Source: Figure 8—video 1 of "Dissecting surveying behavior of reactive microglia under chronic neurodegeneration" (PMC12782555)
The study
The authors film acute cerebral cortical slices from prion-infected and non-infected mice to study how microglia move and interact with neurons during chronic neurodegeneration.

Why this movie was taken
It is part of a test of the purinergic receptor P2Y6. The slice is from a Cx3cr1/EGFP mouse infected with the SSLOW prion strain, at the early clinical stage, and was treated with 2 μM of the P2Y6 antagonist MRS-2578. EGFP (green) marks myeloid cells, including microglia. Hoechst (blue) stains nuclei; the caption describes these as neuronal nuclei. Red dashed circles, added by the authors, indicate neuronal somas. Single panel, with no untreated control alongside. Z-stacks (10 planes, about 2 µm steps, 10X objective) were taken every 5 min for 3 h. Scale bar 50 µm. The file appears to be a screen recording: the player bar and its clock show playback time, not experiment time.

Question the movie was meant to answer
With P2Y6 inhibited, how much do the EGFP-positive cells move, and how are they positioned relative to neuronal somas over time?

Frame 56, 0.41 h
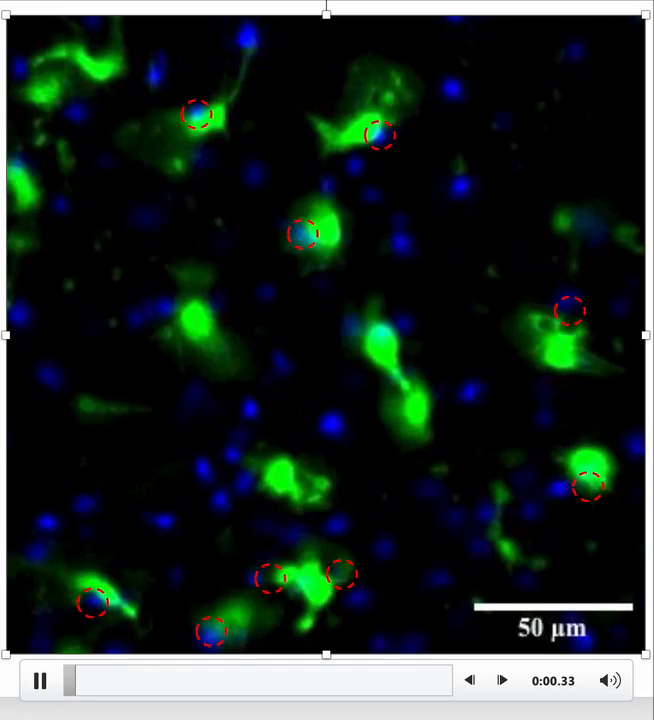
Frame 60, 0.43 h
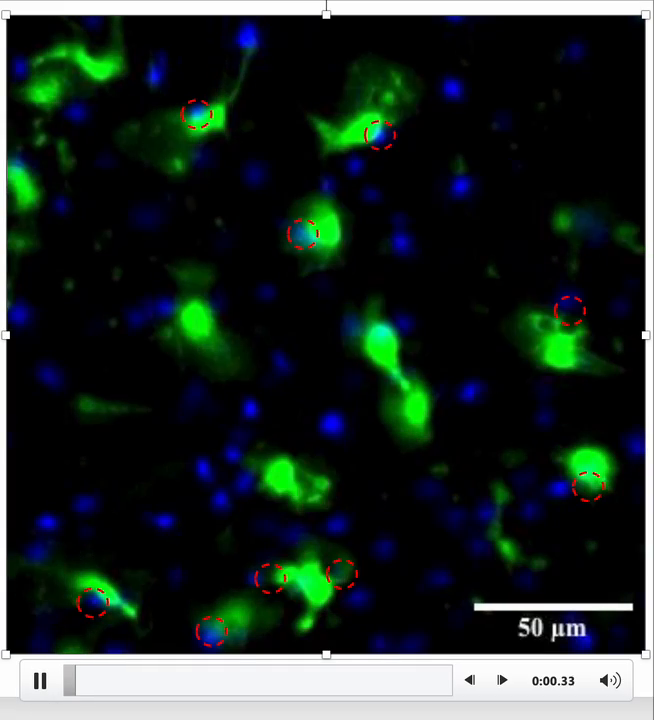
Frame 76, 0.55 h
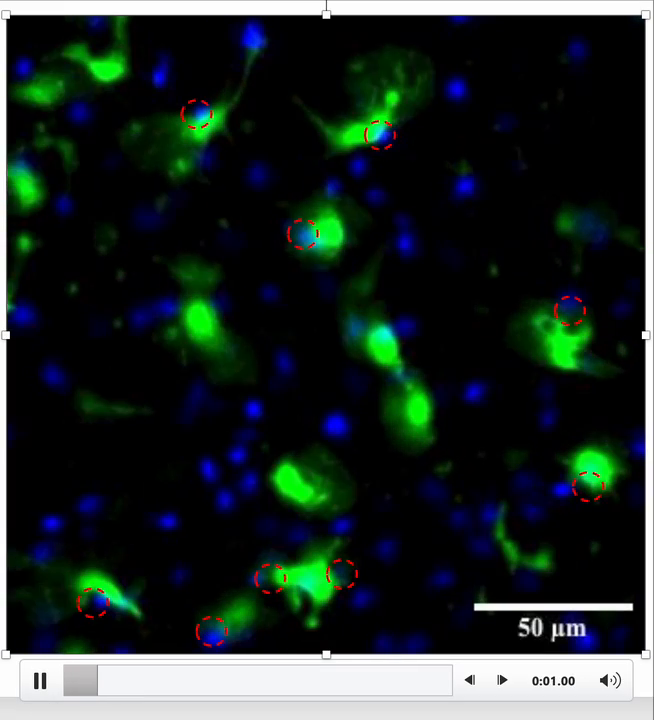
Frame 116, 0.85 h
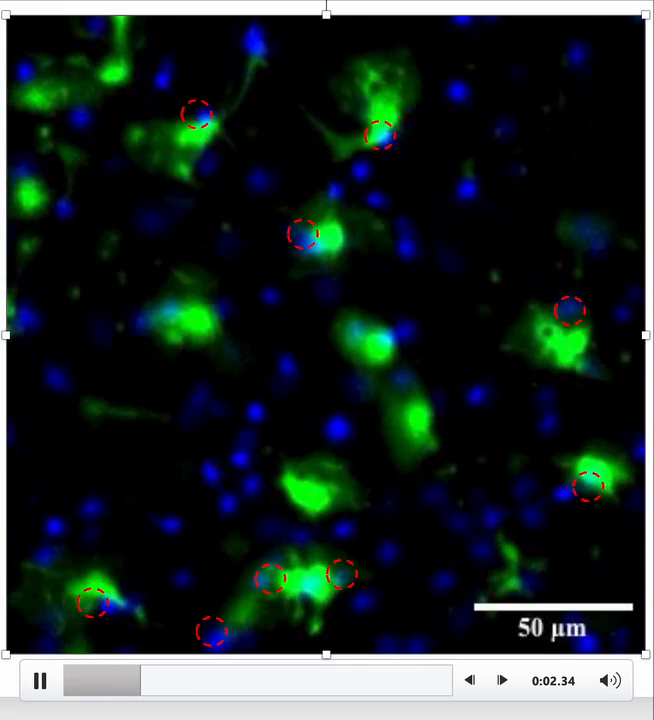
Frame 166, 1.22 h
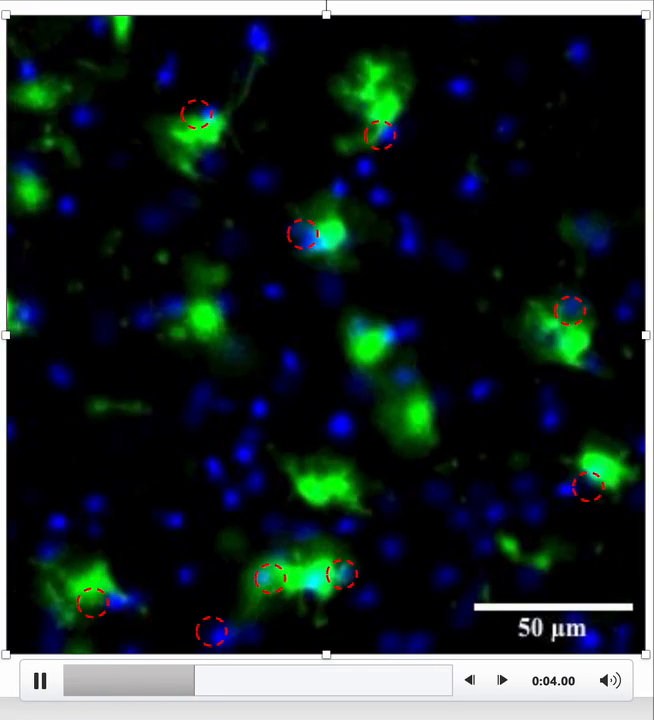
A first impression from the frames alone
A microglion leaves one soma and merges its outline with a microglion already holding two others. Frames: the dim cell stretches toward the pair, uncovers the bottom soma, draws in its tail and gathers at the pair's left soma. One two-lobed EGFP mass then persists to the end. Inference: it could be recruited by the neuron or by the resident microglion, because its target was already occupied rather than free. Its destination argues against simple mutual repulsion between microglia. Contact, depth overlap and fusion cannot be separated here.

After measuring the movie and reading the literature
Microglia crowd together at a shared neuron pair
In one brain slice from a prion-infected mouse, one immune cell left the neuron it was covering, moved about 26 µm in just over an hour and settled beside a neighbouring immune cell at two other neurons, so that their outlines could no longer be told apart in the flattened image.

What cannot be decided comes first. The movie cannot show whether the newcomer was recruited, whether the two cells touch or only overlap in depth, or whether they fuse. Those need arrival counts, z-resolved stacks and two-colour labels, none available here.

Reactive microglia in prion-infected cortex move between neurons instead of keeping to territories; that is the source paper's main message. The question was whether one such cell left its neuron for a place another microglion held, and joined it.

The movement is real, in one pair out of 15-16 EGFP objects in the field. The dim cell over the bottom neuron withdraws during the first 30 minutes: EGFP there falls from 97 to 5 and then to nothing, while the nucleus stays. Fluorescence gathers at the left neuron of the pair: the lower corridor drops from 25.8 to 4.5 units as the left zone climbs from 2.3 to 30.3. The books do not balance exactly: the left zone gains more than the corridor loses, and the resident zone loses some, so part of the left lobe may be resident material. Drift reaches only 4 µm against a 26 µm separation. The dark gap between the cells fills between 15 and 50 minutes and stays filled, though the link later dims from 200 to about 100. A two-lobed mass lasts to the end.

The description needs one correction. The left neuron was barely touched at the start. The resident pushed a lobe on to it at about 15 minutes, partly drew back, and the newcomer arrived soon afterwards. The newcomer already had an arm pointing that way in the first frame.

Recruitment is unsupported but not excluded. A random 27 µm step from cells in this field ends within 8 µm of another EGFP cell in 13-20% of directions, a rough null with settings of my choosing. Directness and a stay of about 1.5 h favour some attraction; one event chosen after viewing cannot establish it. One of five other movies, untreated, shows comparable convergence twice, so P2Y6 block is not required. Four of five showed no clear case by eye, and the non-infected slice kept its somas in place.

The image is flattened, the resident nearly saturated, and no newcomer nucleus could be followed. Sharpness did not separate depths.

The paper reports different microglia visiting one neuron in sequence. I found no count or description of this pair or of joint occupation in the passages and figures opened. Retinal microglia were modelled with contact repulsion. What remains is a single clean example of a known behaviour.

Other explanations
1. Recruitment by the left neuron or the resident microglion (about 12%). For: arm directed that way at time 0, resident lobe reaches the left soma just before arrival, traveller stays. Against: n = 1, chosen after viewing, chance rate 13-20%, no cue measured.
2. Overlap at different depths without contact (about 12%; can also coexist with the best explanation). For: traveller dim and soft, stack spans about 20 µm and is shown flat. Against: traveller reshapes and stops around the left soma, which does not prove contact.
3. Fusion or cytoplasm sharing (about 2%). For: one continuous outline to the end. Against: two lobes persist and no second nucleus is seen in one cell, though no traveller nucleus could be followed at all.
4. Drift, focus or bleaching artefact (about 4%). For: Hoechst brightens across the field (B p99 154 > 217), EGFP gain and loss do not balance exactly. Against: 4 µm drift, group EGFP kept within about 10% of its starting value, bottom nucleus remains while its EGFP goes.
Mutual repulsion: this pair shows no strong exclusion in projection; a population tendency cannot be judged from one pair.

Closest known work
Nearest: PMC12782555 (source, opened in passages): the same mobility and different microglia visiting one neuron. What is left: one example in which the second cell arrives while the first is still there and both stay; the paper calls such visits sequential. Its preprint PMC12157537 was seen in search only.
PMC13365027 (opened in passages): aged microglia lose territorial confinement; no joint arrival in passages read.
PMC11601909 (opened in passages): reactive microglia partly envelop neurons in prion disease; no passage found on two microglia per neuron.
PMC8608893 (opened in passages): developing retina, spacing modelled by contact repulsion; opposite tendency, different tissue and state.
PMC3398896 (opened by keyword, no match; abstract): microglia accumulate at injured neurons in slices; injury-driven.
PMC8429379 (abstract only): myeloid fusion review; fusion not shown here.

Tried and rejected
Drift as cause: 4 µm against about 26 µm. Bleaching or focus loss: group EGFP 71-84 around a start of 79. Repeated or spliced frames: regular 10-frame steps, one small extra change at 251 not examined. Traveller's own nucleus as a fusion test: none separable. Gap minimum along the path: unusable late because the path starts in emptied tissue; replaced by the bottleneck, itself limited once the peak reaches the zone edge. Sharpness as a depth test: traveller 0.10 and resident 0.11 at start, left lobe 0.15 and resident 0.18 at end; does not separate depths.

